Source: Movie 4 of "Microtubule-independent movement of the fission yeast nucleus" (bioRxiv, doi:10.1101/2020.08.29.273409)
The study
The authors film growing, interphase fission yeast (Schizosaccharomyces pombe) and use drugs, mutants and centrifugation to ask what influences the position of the nucleus.

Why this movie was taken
Wild-type cells growing at one tip only were treated with MBC for 15 min to depolymerize microtubules, centrifuged to displace the nucleus at random towards either cell end, then imaged still in MBC. The single marker, CRIB-3mCitrine, binds active Cdc42 and labels growing cell tips; it also accumulates in the nucleus (an artefact, used here to locate it). Signal appears dark on a light background. Two panels, labelled: left, nucleus displaced to the growing tip; right, nucleus displaced to the non-growing tip. Frames are maximum projections of Z-sections 0.6 µm apart, registered and rotated for display. One frame every 5 min; the longest sequence lasts 170 min, and sequences may differ in length. 25°C. No clock or scale bar is visible in the frames supplied.

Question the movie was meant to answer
Without microtubules, what does a displaced nucleus do over time, and does its starting position matter?

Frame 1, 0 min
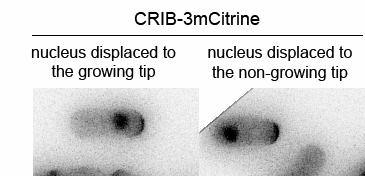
Fission yeast is a rod-shaped cell that lengthens only at its tips, where active Cdc42 directs actin-based delivery of new membrane and wall material. Normally, microtubule bundles attached to the nuclear envelope grow out to the cell ends and push back, keeping the nucleus near the middle. This matters because nuclear position helps set the division plane. Here MBC has removed those bundles and centrifugation has shifted the nucleus, so the experiment asks whether anything else moves or holds it while the tip keeps extending.

Both cells start polarized at one end: CRIB-3mCitrine forms a cap of active Cdc42 at a single tip, with no clear cap at the opposite tip. Polarity has therefore survived microtubule loss and spinning, as expected if Cdc42 and actin can maintain an established growth site. In one cell the nucleus, marked by its CRIB accumulation, lies about two-thirds of the way toward the capped tip, still separated from it by cytoplasm. In the other it sits about a quarter of the cell length from the non-growing end. The two nuclei are thus off-centre in opposite directions relative to growth. One frame cannot show whether either tip is extending or either nucleus is moving.

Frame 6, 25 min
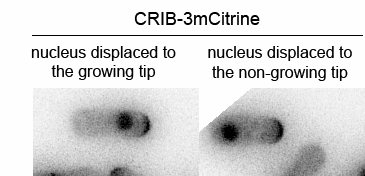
Both cells keep elongating from the original tip without microtubules, and their nuclei begin to behave differently. Active Cdc42 stays capped at that tip, varying in intensity from frame to frame, with no clear cap at the opposite end, so polarized growth continues.

In the cell with its nucleus near the growing tip, the nucleus advances gradually in the same direction as the tip, so the gap between them widens only slightly. Part of this apparent advance may be registration drift, because the faint non-growing end seems to shift the same way. In the other cell the tip moves forward by a similar small amount but the nucleus stays near the non-growing end, so its distance from the tip increases.

Neither nucleus recentres, as expected with the microtubule bundles gone. The forward movement hints that something near the growing tip carries the nucleus along, perhaps actin-dependent transport or movement of cytoplasm and membranes, but this marker cannot distinguish these, and the shift is still small.

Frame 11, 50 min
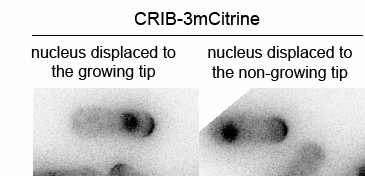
The nucleus near the growing tip now gains on that tip, while the displaced nucleus at the other end stays put as its cell elongates. In the first cell the nucleus advances about a quarter farther than the tip, most of it between 40 and 50 min, so the cytoplasm between them shortens slightly and all the added length appears behind the nucleus. Its non-growing end barely moves, and if anything slips backward, so drift, my earlier concern, cannot explain this advance. In the second cell, the tip advances similarly but the nucleus does not, and all the new length separates them.

Starting position therefore matters. If cytoplasm simply stretched evenly, the first nucleus should lag behind its tip, covering about two-thirds of the distance, and the second should creep forward; neither is evident, though these shifts are small. A tip-associated influence with limited reach, probably involving actin or membrane connections, fits better but remains a guess. Active Cdc42 briefly weakens and spreads at the first cell's tip around 35 min, then recovers, without any evident interruption in nuclear advance.

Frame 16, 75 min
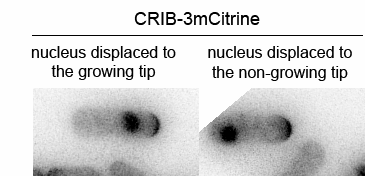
Both cells keep extending steadily at their Cdc42-capped tips, but the nucleus near the growing tip has stopped keeping pace. It stays almost where it was at 50 min while the tip moves on, so most of this interval's new length now lies between nucleus and tip. This nucleus did outrun its tip just before, so its following is intermittent rather than a fixed link.

In the other cell the nucleus again remains near the non-growing end and its distance from the tip grows. Neither nucleus moves toward the cell middle by its own movement. Even stretching of the cytoplasm should have carried the first nucleus well forward, so new volume seems to be added locally behind the tip, leaving the nucleus in place.

The pause could mean that a tip-associated pull, probably actin- or membrane-based, acts in bouts or fades with distance. The first cell's active Cdc42 cap fluctuates, dipping around 65 min, but tip extension continues, so a halt in growth does not explain the pause.

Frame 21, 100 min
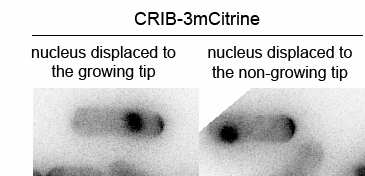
The nucleus near the growing tip moves forward again, by roughly two-thirds of the distance its tip advances, with most of the shift in a step around 85–90 min and little before or after. The earlier pause was therefore not a permanent loss of movement, although the cytoplasm between nucleus and tip still lengthens slightly. The non-growing end does not shift forward with it, so drift is an unlikely cause.

The other nucleus stays near the non-growing end while its tip extends by a similar amount. It has not recentred, and the distance to its tip keeps growing.

Even stretching of the cytoplasm predicts about this much total advance in the first cell, so the distance alone does not require a pull. It fits the timing less well, because the tip grows steadily while the nucleus pauses and then steps. It should also by now have moved the other nucleus forward by about a quarter of its tip's advance, and no such movement is evident, although that cell's rear end is faint. An intermittent actin- or membrane-based pull remains possible.

Active Cdc42 varies in strength and breadth but stays at the original tips, with no clear cap at the opposite ends, so both cells still grow from one end.

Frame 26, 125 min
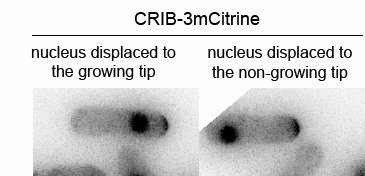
The nucleus near the growing tip advances steadily and keeps full pace with its tip, moving slightly farther than the tip does, so the cytoplasm between them stops lengthening and may shorten a little. Nearly all the new length now lies behind this nucleus, while the non-growing end stays essentially in place. Even stretching would move it only about two-thirds as far as the tip, so the explanation I allowed at 100 min cannot account for this interval.

The other nucleus stays near the non-growing end as its tip extends by a similar amount, and the distance between them keeps growing. Neither nucleus recentres.

Without microtubules, something near the growing end probably carries or pulls a nearby nucleus forward, though not uniformly, given the earlier pause. Actin- or membrane-based links remain plausible, as does forward flow of cytoplasm; CRIB cannot separate them. Active Cdc42 fluctuates within the caps but remains at the original tips, consistent with continued one-ended growth.

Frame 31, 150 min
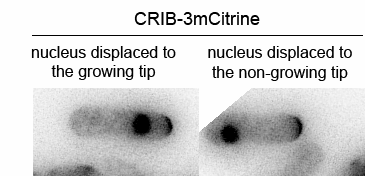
The nucleus near the growing tip still moves forward without microtubules, but it loses the full pace of the last interval, covering a little over half the distance its tip gains. Most of the advance comes around 130–135 min, and the cytoplasm ahead lengthens slightly. The non-growing end does not shift forward, so drift is not carrying the nucleus along. Even stretching of the cytoplasm predicts slightly more movement than this, so this interval alone does not require a pull. It does not explain the stretches to 50 and to 125 min, when the nucleus moved at least as far as the tip, or the near-standstill between them, since the tip grew steadily throughout.

The other nucleus remains near the non-growing end, with at most a slight forward creep, while the distance to its tip increases until its sequence stops at 145 min and is then held as a still. Neither nucleus recentres, so growth alone does not restore central position here. In other work, intact microtubules efficiently recentre displaced nuclei (PMC6829894).

Active Cdc42 remains confined to the original tips, with its distribution within each cap still changing. Both tips keep extending while recorded, so continued growth accompanies the variable following; intermittent actin- or membrane-based coupling is still only a guess.

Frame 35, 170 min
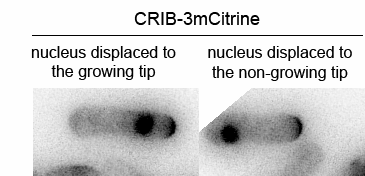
Without microtubules, the nucleus near the growing tip again moves forward, by about four-fifths of the distance its tip gains. Much of the shift comes between 160 and 165 min, with a slight step back afterwards. The non-growing end does not follow, so the added length lies mainly behind the nucleus. This exceeds the roughly 70% expected from even stretching, but by too little to establish a pull. Active Cdc42 weakens around 155–160 min and then strengthens, while the tip keeps advancing.

The other cell's last new image was at 145 min and is held as a still, so its unchanged nucleus and tip say nothing about arrested growth.

Overall, neither nucleus recentres while recorded: each stays on the side where it was displaced, so starting position matters. The first nucleus began about two-thirds of the way to its tip and ends at about 70%, so even stretching matches its net advance. It does not match the course, in which a steadily growing tip was accompanied by a nucleus that at times outran it and at times nearly stopped. An intermittent pull or drag linked to the tip fits that better, but nothing labelled here shows what would supply it.

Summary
Fission yeast normally keeps its nucleus central because microtubules attached to the nuclear envelope push against the cell ends (PMC6829894). MBC removed that system here, while active Cdc42 kept growth at the original tip of each cell, as its fluctuating CRIB cap showed.

The first cell lengthened by nearly half over 170 min. Its nucleus, displaced toward the growing tip, advanced about three-quarters as far as that tip. It kept pace overall until 50 min, outrunning the tip at 40–50 min, nearly stopped until 75 min, then advanced unevenly, matching or slightly exceeding the tip at 100–125 min. It began about two-thirds of the way to the tip and ended at about 70%, although the cytoplasm ahead of it lengthened.

The second cell also grew steadily, by about a third, until its sequence ended at 145 min. Its nucleus stayed near the non-growing end, so nearly all the new length separated it from the growing tip and it became more eccentric. Neither nucleus recentred.

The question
Starting position matters in these two cells: the nucleus near the growing tip advances with growth, whereas the one near the non-growing end stays there (compare 0, 50, 100 and 125 min). Had the first nucleus stood still, elongation alone would have left it near the middle by 170 min, so its off-centre position required movement.

Even stretching of the cytoplasm gives the first nucleus's net advance but not its bouts and pause. For the second nucleus it predicts an advance of about a quarter of tip growth; almost none is seen, and allowing for possible backward drift of its faint rear end gives at most about a tenth.

The same study's other movies argue that growth does not simply carry the nucleus. In MBC, nuclei starting near the cell centre advance a little under half as far as the tip in the wild-type cells shown, but barely move, while the tip grows on, in the cells lacking the formin For3, which assembles actin cables, or the VAP proteins Scs2 and Scs22, which link ER to plasma membrane. In cells lacking both type V myosins the nucleus still follows the tip. The likely reading is that actin cables from the growing tip, with ER- or membrane-linked VAPs, move a nucleus within their reach, without myosin V. This movie images neither actin nor ER, and each condition is one or two cells.

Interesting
1. The first cell's nucleus pauses and advances while its tip keeps growing. Tip coupling could be intermittent, perhaps as actin cables come and go, but small shifts and projection make me only modestly confident. Faster imaging of nuclear envelope, ER and actin together would test this.

2. Both cells remain one-ended as they elongate. In other work, microtubules deliver the Tea1–Tea4 polarity proteins needed to start growth at the second end (PMC4737401), so MBC could prevent the switch. However, the untreated cells in the companion movie also stay one-ended for about 170 min, and monopolar cells were chosen, so MBC is not needed to explain it. Matched, unselected cells with and without MBC, with cell size and cell-cycle stage tracked, would test it.

3. The first cell's nuclear CRIB signal looks broader and stronger by 170 min, and the second's rises slightly. The nucleus may grow with the cell, since nuclear and cell volume scale together in fission yeast (PMC6899009). CRIB accumulation or focus could also explain it, and the signal saturates the display from about 100 min, which exaggerates its width. My confidence is low; a nuclear-envelope marker and three-dimensional volume measurements would decide.

